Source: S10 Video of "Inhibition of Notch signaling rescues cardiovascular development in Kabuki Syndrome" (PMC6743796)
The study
The authors made zebrafish mutants for kmt2d, the gene most often mutated in Kabuki Syndrome, examined their heart and blood vessel development, and tested what blocking Notch signalling does to it.

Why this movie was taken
It belongs to a set of four comparing wild-type and mutant embryos given solvent (DMSO) or the Notch inhibitor DAPT. This one is a live kmt2d zy59 mutant treated with DAPT from 1 to 2 days post fertilization (dpf), washed, then filmed from 2 dpf. Tg(kdrl:GFP) marks endothelial and endocardial cells; the signal is shown as inverted grayscale, so darker means more GFP. Single panel, confocal maximum projection, lateral view of the region where the aortic arches develop, head to the left. One image every 20 min; the caption says 10 h in total (Methods say 12 h), but the file has 20 frames and no clock, so the exact span and interval shown are unsure. Scale bar 50 µm.

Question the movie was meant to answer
How do endothelial cells and vessels in the aortic arch region behave over time in a kmt2d mutant after early DAPT treatment?

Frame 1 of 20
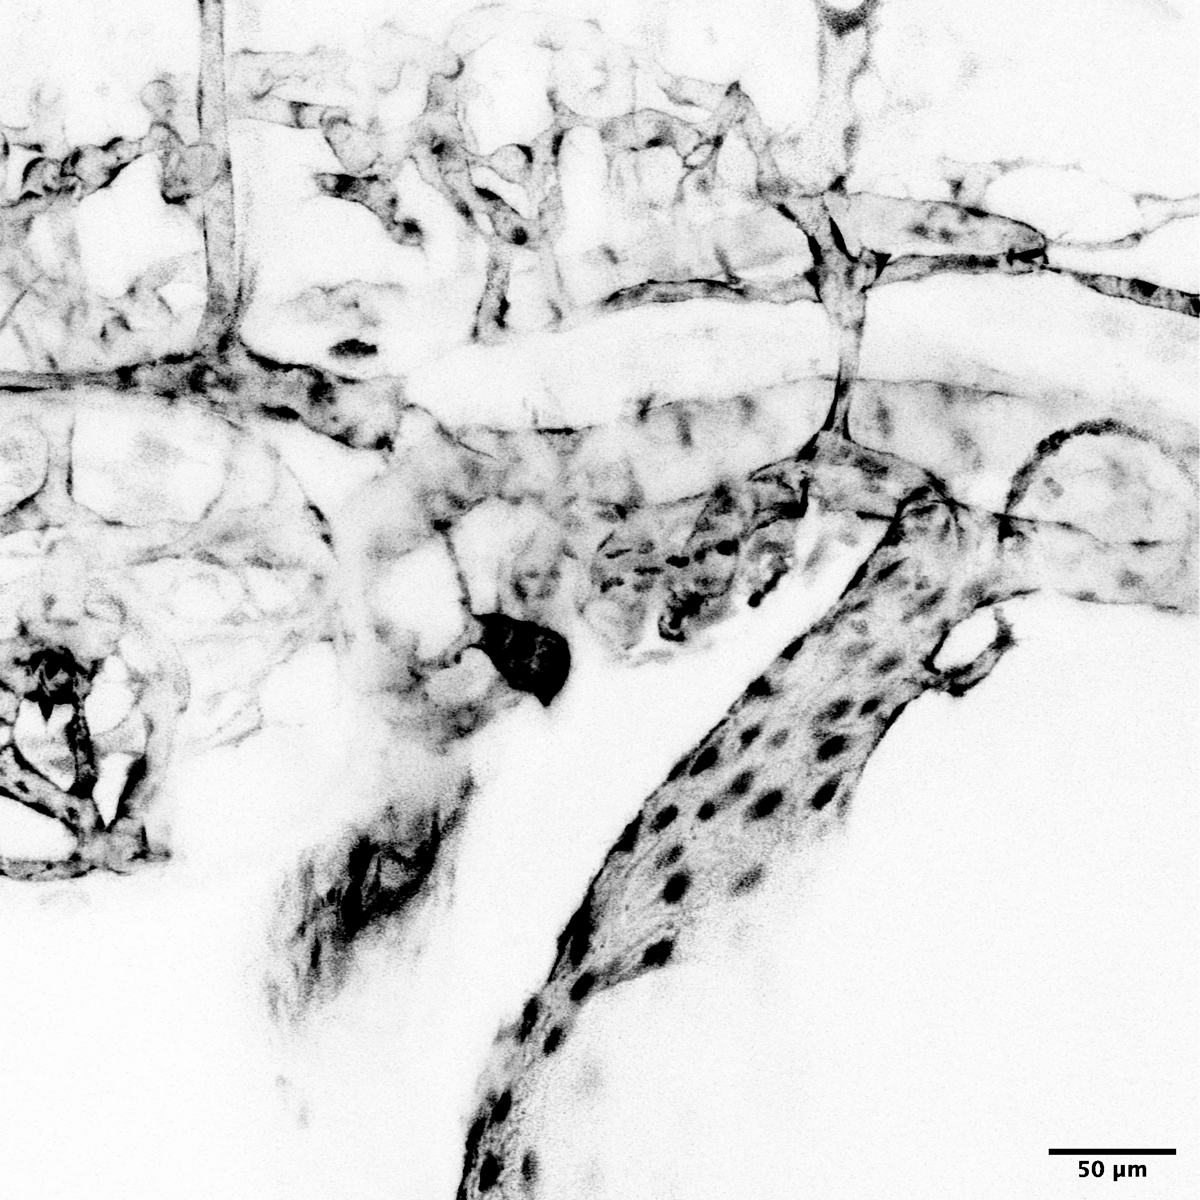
The system is the embryonic circulation at the head-trunk boundary. Normally the heart pumps blood through paired pharyngeal arch arteries into the dorsal aortae, and the cardinal veins return it through the common cardinal vein. At about 2 dpf the posterior arches are still being built: in other zebrafish work, arch 5 condenses by 36 h, sprouts dorsally at 48 h and is a tube by 60 h (PMC10114070). In other vessels, Notch restrains excess sprouting and supports arterial identity. Kmt2d is a histone H3K4 methyltransferase that helps activate developmental enhancers. Because DAPT was washed out before filming, the movie asks how mutant endothelium builds arches after Notch was blocked during an earlier window.

Much of the network is already in place. The common cardinal vein, probably the broad sheet descending over the yolk, has a continuous endothelium, its nuclei standing out as GFP-rich ovals. Head vessels form open, branched tubes. The streaked patch ventral to the arches is probably endocardium smeared by the heartbeat.

The arch region looks less mature. A broad, weakly labelled vessel descends toward the heart, probably the first arch artery. Behind it one compact, strongly kdrl:GFP-positive mass, roughly 42 by 28 µm, hangs from a thin dorsal strand. It is probably the primordium of the opercular artery, which in the study's wild-type movie grows backward from this place as a strongly labelled tube, though an abnormal aggregate is possible. Farther back, faint rounded segments holding scattered GFP-rich cells hang below the dorsal vessels, probably arches 3–6, with no open tube evident.

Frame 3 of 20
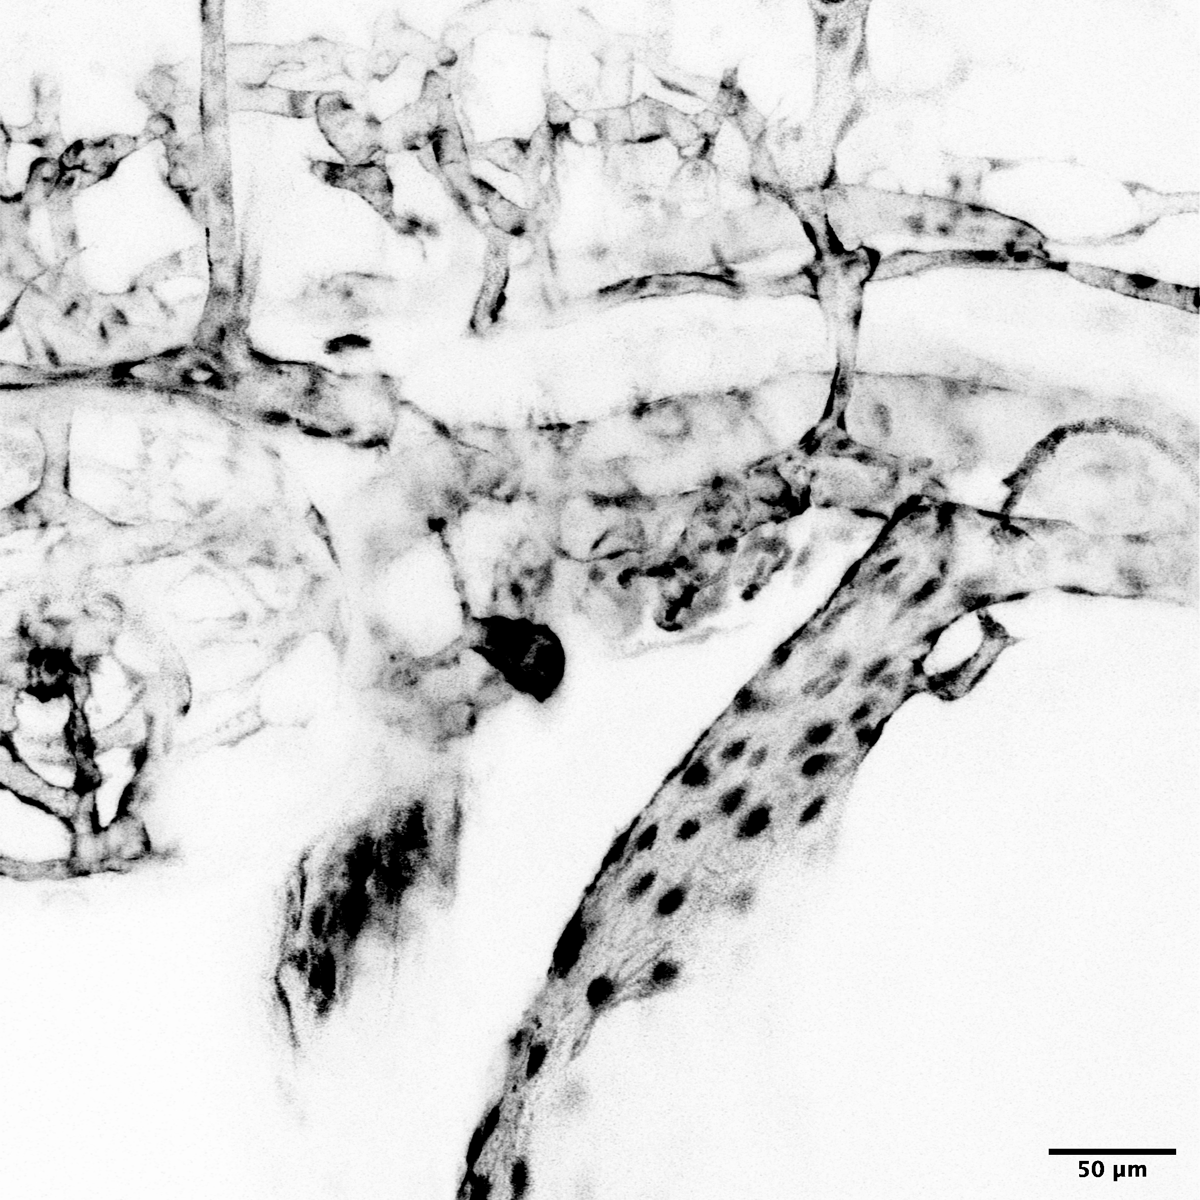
The arch endothelium largely holds its arrangement over these two intervals. The strongly kdrl:GFP-positive mass stays tethered by its thin strand and keeps about the same size, though its pointed free end becomes blunter. That shows cell-shape change or slight turning, but no sprout, connection or lumen forms, so primordium and abnormal aggregate both remain possible. The strand keeps its attachments, so it may be an immature link to the dorsal vessels, but nothing shows that it carries blood.

The presumed common cardinal vein changes more clearly. Its nuclei advance together by roughly 5–8 µm along the vessel, ventrally over the yolk, keeping their order, while the neighbouring arch mass barely moves. This fits collective endothelial migration, known to shape this vein in other zebrafish work, although shifting of the whole sheet over the yolk could contribute. Farther ventrally, the endocardial pattern differs in each frame, as expected if each scan catches different beat phases; it need not mean remodelling.

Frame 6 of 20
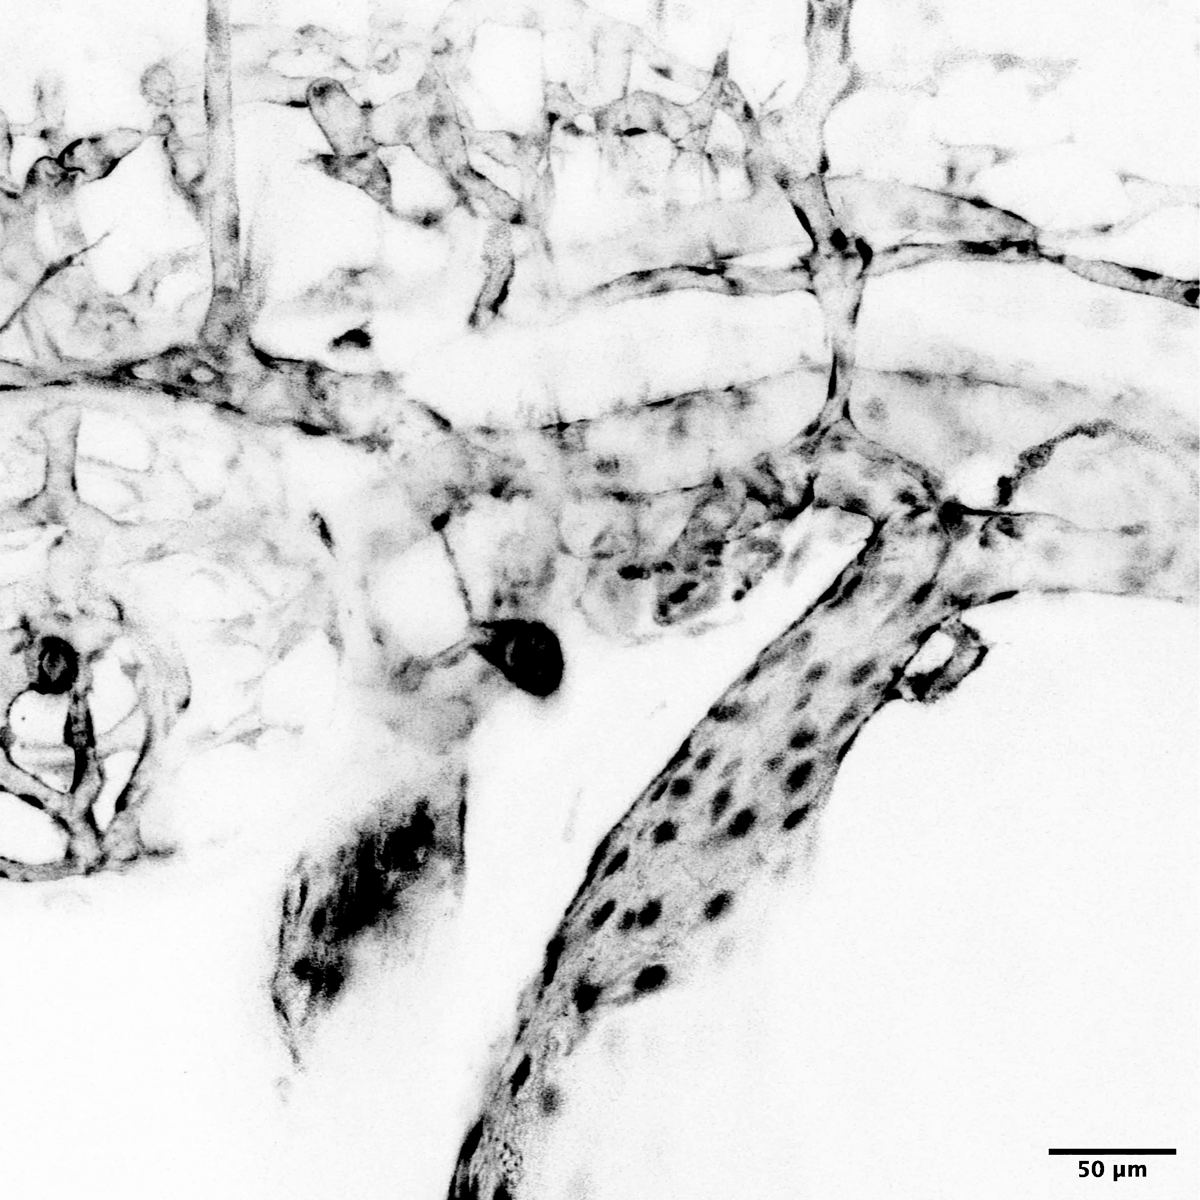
The presumed common cardinal vein is still remodelling collectively, and its cells are not moving equally. Along its anterior side and centre, many nuclei travel roughly 9–13 µm ventrally and anteriorly over the three intervals, the fastest about 16 µm, while most posterior ones cover about 5–9 µm. The anterior wall also bulges forward as the cells stay in a continuous sheet. A passive shift would carry neighbours about equally, so these unequal speeds favour active migration. The small vascular loop on the posterior wall moves about 7 µm forward and its gap begins to narrow, so its cells may be drawing toward the vein. A small extra nucleus becomes visible between two larger ones, but no division is seen; it may have come from an overlapping layer.

The arch mass keeps its size, tether and rounded free end. A side strand reaching anteriorly from it looks sharper, but no lumen or new connection has opened. Its growth therefore seems slow or stalled while the nearby vein remains active. Head endothelium is active too: a thin anterior sprout advances roughly 10 µm into the space between vessels, led by a fine process with a thicker cell body behind.

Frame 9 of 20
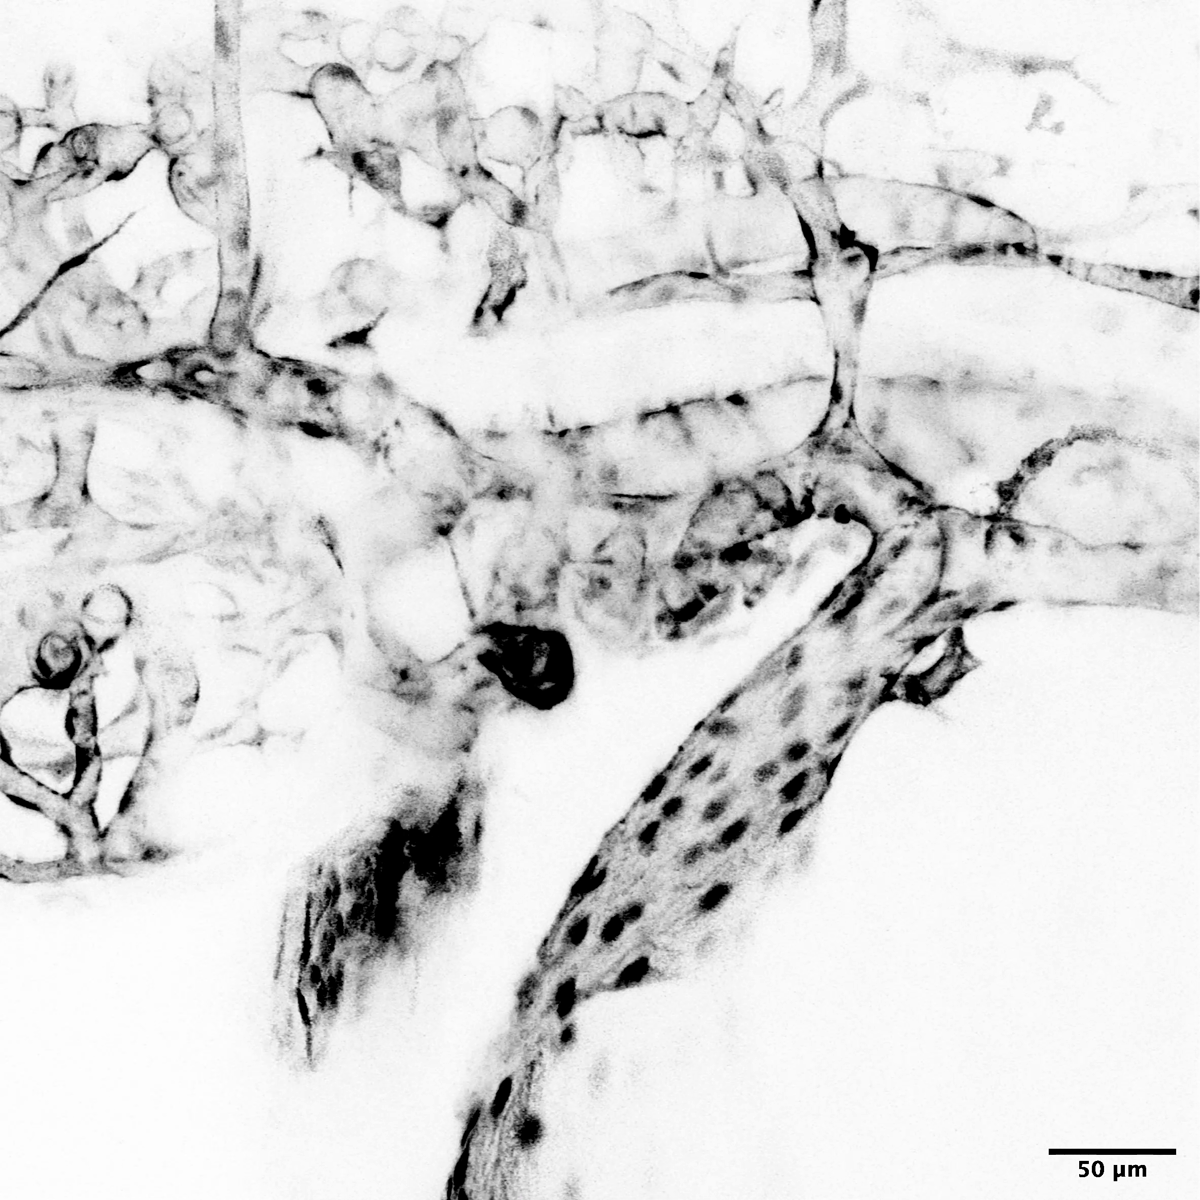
The arch mass is now reorganising inside, so calling it stalled was premature. Its endothelium begins to separate into a strongly kdrl:GFP-positive rim around weaker pockets. These grow clearer step by step and persist, while the mass broadens by only about 4 µm and shifts a few micrometres ventrally. This could be early lumen formation, as clustered cells hollow into a vessel, or a loosening or rotating aggregate. The pockets are not shown to join one another or carry blood, and the tether stays thin, so no functional vessel is shown.

Sprouting works elsewhere: the thin anterior head sprout lengthens by roughly 14 µm, beyond slight tissue drift. A second sprout starts to descend from a head vessel behind it, and an isolated GFP-rich cell farther ventrally extends a process upward. Endothelium here has therefore not lost its general ability to extend after DAPT washout.

The vein's collective migration is losing speed. Its typical advance falls from nearly 3 µm per interval to below 1 µm by the end of these three, although some nuclei still cover 10–13 µm in total while many others cover 2–6 µm. The gap in the loop on the posterior wall narrows further, probably by the cells drawing together, though tilting could contribute.

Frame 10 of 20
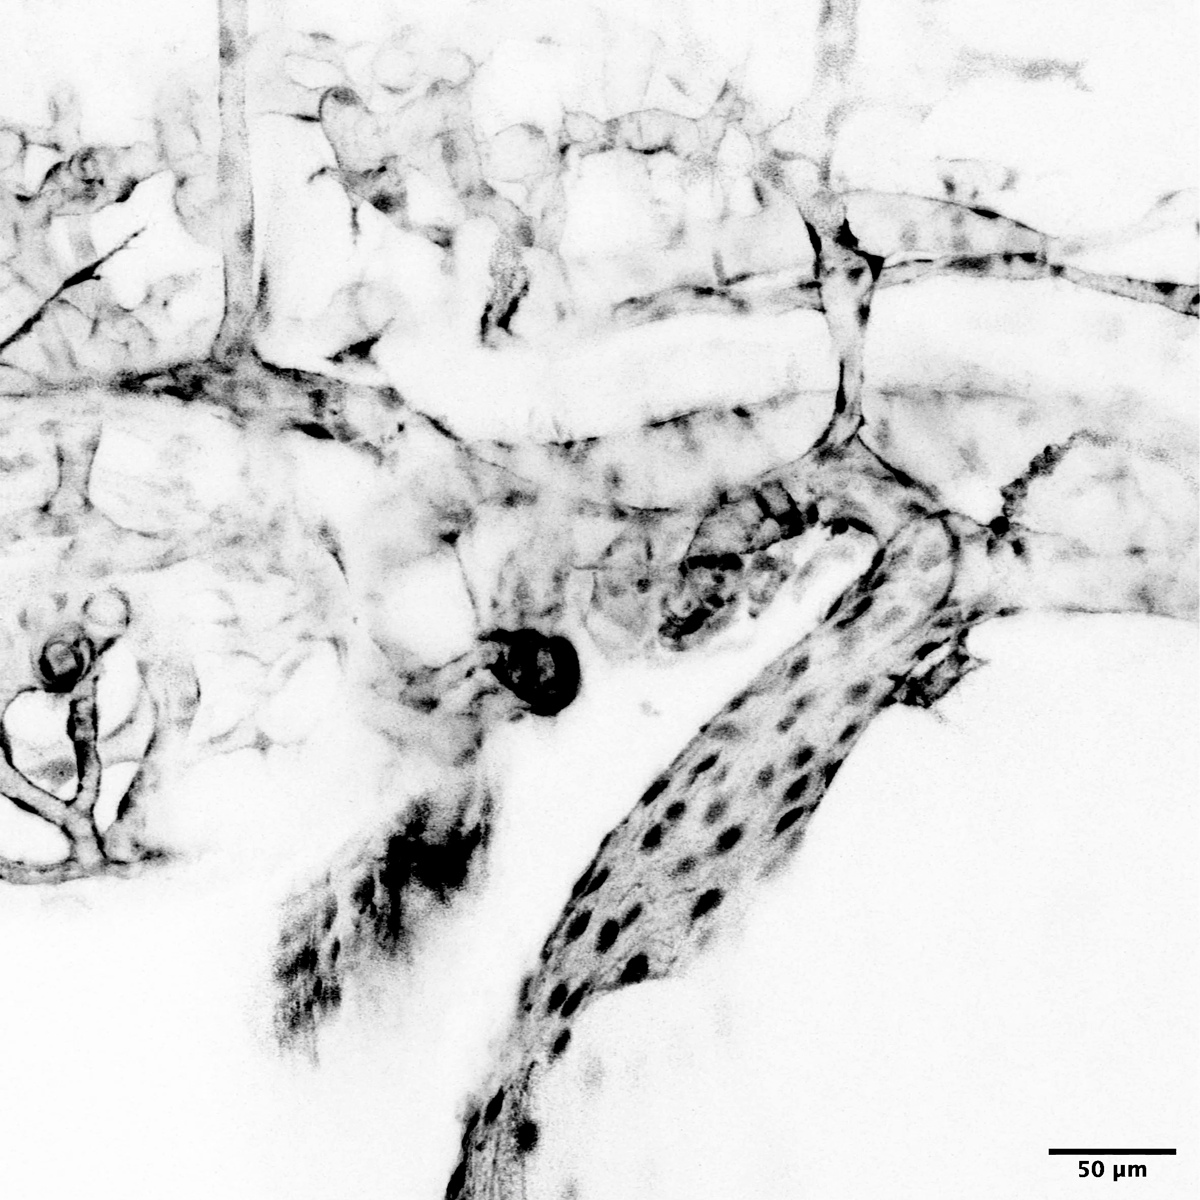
The arch mass keeps its hollowed architecture: a strongly kdrl:GFP-positive rim still surrounds the weaker pockets, and the rim now looks smoother and more complete. Persistence favours endothelial cells arranging around small cavities, as in early lumen formation, over a chance view of a loose clump. Still, the mass neither elongates nor gains a wider tether, so nothing yet shows a perfusable vessel. Several strands now stand out between its anterior side and the adjacent endothelium. They could be new contacts, but the dorsal vessels shift and fade together, suggesting that the tissue moved in depth, so existing strands may simply have come into view. The anterior head sprout moves with its surroundings without clear extension, while the younger sprout descending behind it grows by a few micrometres.

On the posterior wall of the presumed cardinal vein, the loop's gap shrinks to a slit, continuing its narrowing, probably by cells drawing together, though tilting remains possible. Most of the vein's nuclei move only about 1–5 µm, so little migration is detectable beyond drift.

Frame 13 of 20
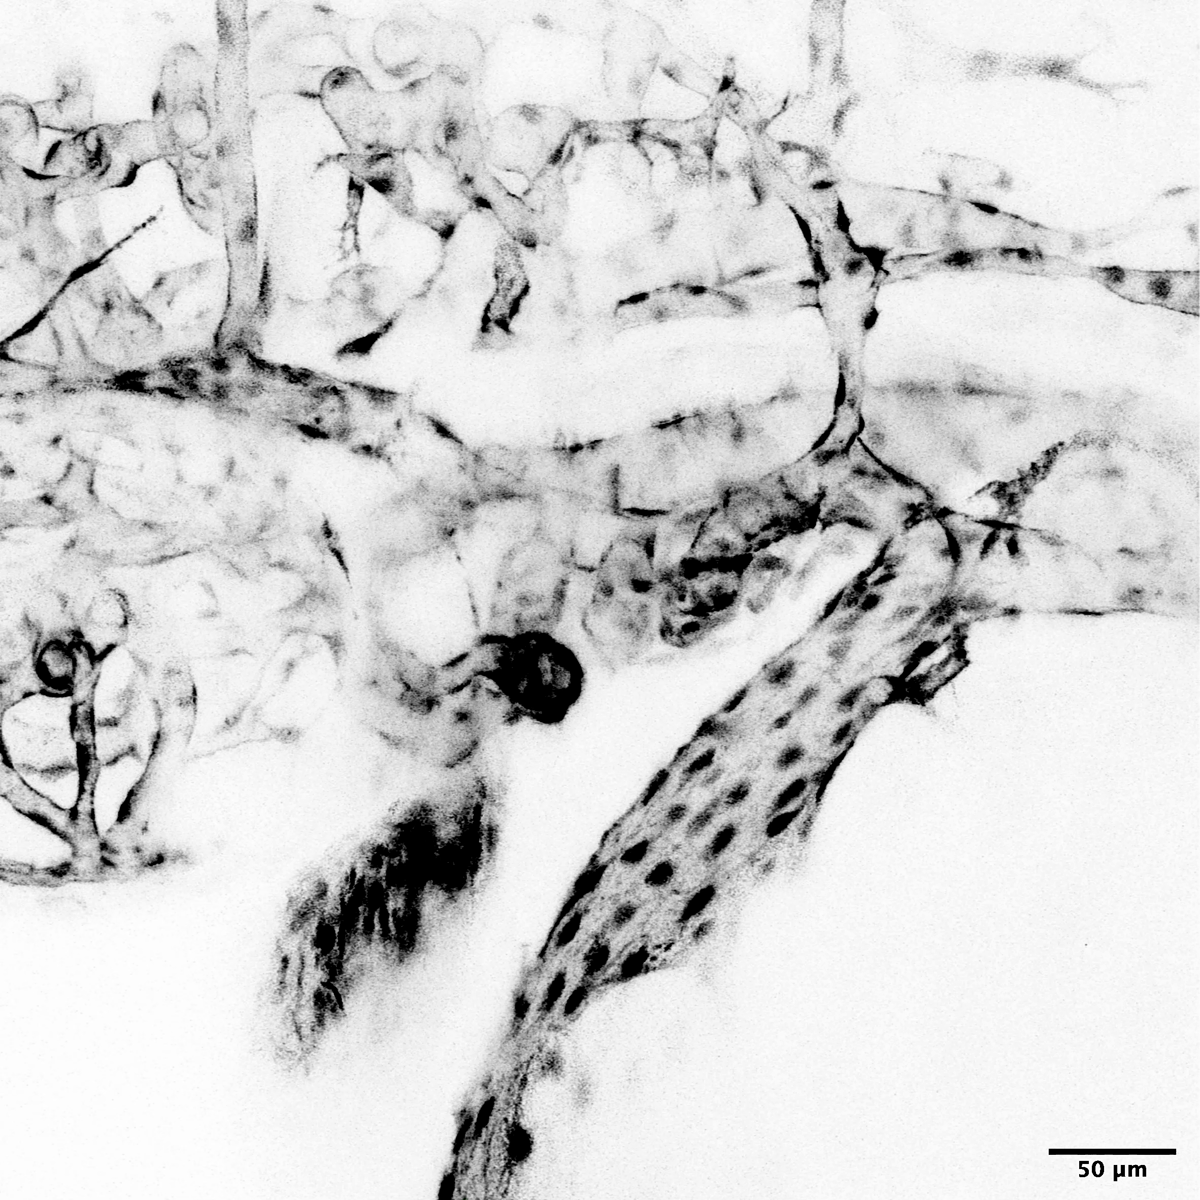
Head endothelium is now building new connections. An isolated GFP-rich cell, whose process already pointed dorsally, becomes joined by a thin strand to the tip of a vessel above it: the gap is spanned faintly, then continuously. This looks like tip cells meeting to form a new anastomosis, although a lumen is not shown. The neighbouring descending sprout grows step by step to roughly 34 µm and ends in several fine branches, probably filopodia of an exploring tip cell.

The vein stays slow. Most of its nuclei move only about 1–4 µm in three intervals, though several central ones still advance 8–12 µm through the sheet, so the migration has become patchy and not stopped. The loop on its posterior wall keeps narrowing, and fine processes reach from it over the yolk.

The arch mass keeps its rim and size, but its pockets fluctuate: they look like one larger space, then are divided again. Its cavity therefore seems unstable or is changing orientation. Anteriorly, two roughly parallel strands flank a paler gap, perhaps the walls of a forming neck, though separate strands could look the same. No blood flow is shown. In the segments behind, probably posterior arches, some GFP-rich cells look rounded, about 7 µm across; they may be rounding endothelium or blood progenitors.

